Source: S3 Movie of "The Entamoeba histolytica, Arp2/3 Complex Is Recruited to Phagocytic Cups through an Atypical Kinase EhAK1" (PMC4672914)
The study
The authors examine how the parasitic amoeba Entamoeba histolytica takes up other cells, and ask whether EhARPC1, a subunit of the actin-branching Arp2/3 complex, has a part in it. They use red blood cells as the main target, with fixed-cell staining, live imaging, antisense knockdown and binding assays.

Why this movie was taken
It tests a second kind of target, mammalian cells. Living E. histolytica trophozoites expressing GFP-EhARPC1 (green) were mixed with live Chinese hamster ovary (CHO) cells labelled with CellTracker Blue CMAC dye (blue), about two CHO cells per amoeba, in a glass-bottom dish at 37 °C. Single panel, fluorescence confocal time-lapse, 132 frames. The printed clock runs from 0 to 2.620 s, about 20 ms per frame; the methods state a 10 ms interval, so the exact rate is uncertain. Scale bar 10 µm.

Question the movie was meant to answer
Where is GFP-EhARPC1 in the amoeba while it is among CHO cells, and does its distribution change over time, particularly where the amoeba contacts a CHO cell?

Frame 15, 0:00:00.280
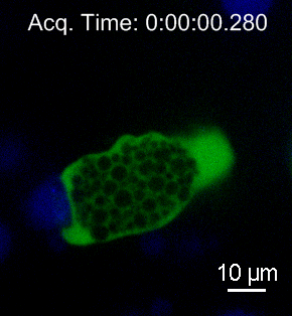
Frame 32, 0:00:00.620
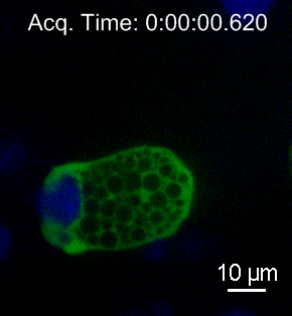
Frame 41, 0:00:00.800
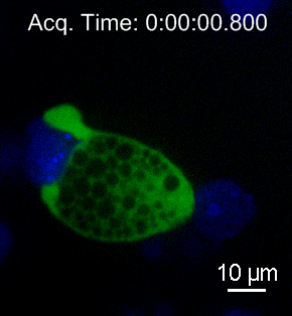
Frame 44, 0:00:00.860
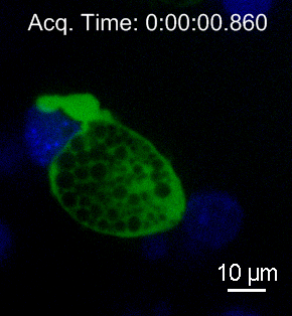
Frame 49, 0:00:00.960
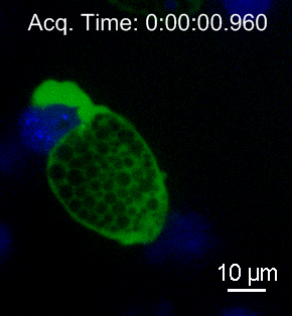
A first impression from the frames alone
Contact-side EhARPC1 follows the outcome: low in the failing cup, high in the successful one, lost after uptake. Seen (ratios to free cortex from the notes): about 1.3 at first touch, 0.55–0.8 while the first cup deepens and opens, 1.5–2 in the second cup (frames 63–76), a brief dip, then about 0.7 around the enclosed cell. Inference: a base enriched in Arp2/3 might distinguish productive cups from abortive ones. Alternative: the band is a layer of clear cytoplasm whose thickness varies, since it never exceeds the clear lobes.

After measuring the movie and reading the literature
Actin-branching signal at the cup rises and falls
In one amoeba handling one mammalian cell, the fluorescent actin-branching protein at the contact brightened, dimmed, brightened again and faded after uptake, but a single unbroken contact cannot show that the dim spell marks a failing attempt.

The tests needed for an outcome claim cannot be run on this material: many failed and completed cups, a cytosolic reference in the same cell, and three dimensions. What exists is one amoeba, one prey, one completed uptake and no release. Prey and amoeba touch in 90 of 90 frames up to closure, so the two 'cups' are phases of one contact.

Within that limit the signal really changes. The contact band relative to free cortex is 1.12 at first touch, 1.15 as the first cup advances, 0.85 when the prey looks wrapped, 0.68 as the cup appears open, 1.45 at frames 67-76, 1.04 during closure and 0.71 after enclosure. The main order holds in eight of eight measurement settings. I found no saturation in sampled frames and no repeated frames, bleed is small, and the field jump at 62-63 leaves the ratio continuous.

The first description needs correcting. The first cup is not low while it deepens; the low phase follows, at frames 24-56. Recovery starts before frame 63. The final attempt is near 1 at closure. Both phases of the contact therefore contain high and low periods. Raw contact brightness at the second peak (108) barely exceeds first touch (102); a dimmer free cortex supplies part of the ratio.

What causes the change is untested. The band never exceeds the bright vacuole-free lobes, so thickness of clear cytoplasm could contribute. Against thickness alone, contact bands of similar apparent width rise from 69 to 103, and the paper's fixed cells show overlap with F-actin and a GFP-alone control. A change of optical section is possible: a second CHO cell comes into focus around frames 33-36 while unrelated objects stay constant. But vacuole-pattern change is not unusual then, and prey brightness or sharpness explains little.

The red-cell movie agrees on loss in one cup: its base falls from 89 to 59 as it closes, with free cortex at 53. No failing cup was noticed there in sampled frames.

The source paper already reports presence at CHO cups until closure and absence after separation; its montage of this movie skips most of the ambiguous interval. The nearest opened paper shows Dictyostelium cups advancing, retracting and retrying, with ArpC1 high for minutes in a cup that finally fails. That argues against a general low-means-failing rule.

Verdict: a real rise and fall in one cell with a corrected time course; no support for an outcome signal; low interest.

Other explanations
1. Base enrichment distinguishes productive from abortive cups. For: 0.68 when the cup appears open, 1.45 before completion. Against: 0 releases, 1 contact; 1.15 while the first cup advances; 1.04 at closure. About 0.05.
2. Real retraction and retry, with Arp2/3 following actin activity rather than predicting outcome. For: the order of phases, the rise before closure, width-matched brightness 69 to 103, Dictyostelium precedent. Against: no actin marker, no 3D. About 0.4 as a contributor; overlaps the best explanation.
3. Clear-cytoplasm thickness alone, no recruitment. For: never above lobes. Against: width-matched rise; fixed-cell F-actin overlap and GFP-alone control in the paper. About 0.3 as the main cause.
4. Change of optical section. For: second CHO cell and larger prey outline at 33-36. Against: pattern test not distinctive, weak correlation with prey brightness. About 0.25 as a main cause.
5. Measurement artefact (jumps, bleed, saturation). Against: checks. Below 0.05.

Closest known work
Nearest: PMC3022777 (opened in passages), Dictyostelium with budded yeast. Cups advance, retract, re-advance or release; ArpC1 stays enriched about 3 min in an arrested cup and disappears before release. Same: Arp2/3 follows a reversible cup. Differs: other amoeba and prey, with real releases; there a finally unsuccessful cup was high until it gave up. Left as new: only a time course of this kind in 1 Entamoeba with a CHO cell, not an outcome rule.

PMC7614961 (opened in passages), Dictyostelium macropinocytic cups: failed cups described, Arp2/3 rings; no prey.

PMC3531509 (opened in passages), EhCaBP3 and actin at Entamoeba cups, including CHO targets; no outcome comparison in the passages read.

PMC4672914 (source): enrichment to closure, loss after.

Search results only, not opened: PMC4192601, PMC5524646, PMC4634337.

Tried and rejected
Automatic blue segmentation lost the prey in mid-movie; replaced by hand-placed centres and rays, checked on an overlay. Width-matched comparison: the free-cortex half failed (many widths near 2 px), contact half kept. Lobe-edge blur estimates erratic, 0-11 px, so no blur limit is claimed. The septa reference was contaminated by lobes. S2 frames 14 and 16 failed masking. Field jump as cause of the rise: rejected. Prey brightness or sharpness as cause: weak. A distinctive vacuole-pattern change at 31-36: not found, so my earlier stronger claim of a roll was withdrawn. Gap size after frame 63 is not meaningful once arms overlap the prey; only touching is used.

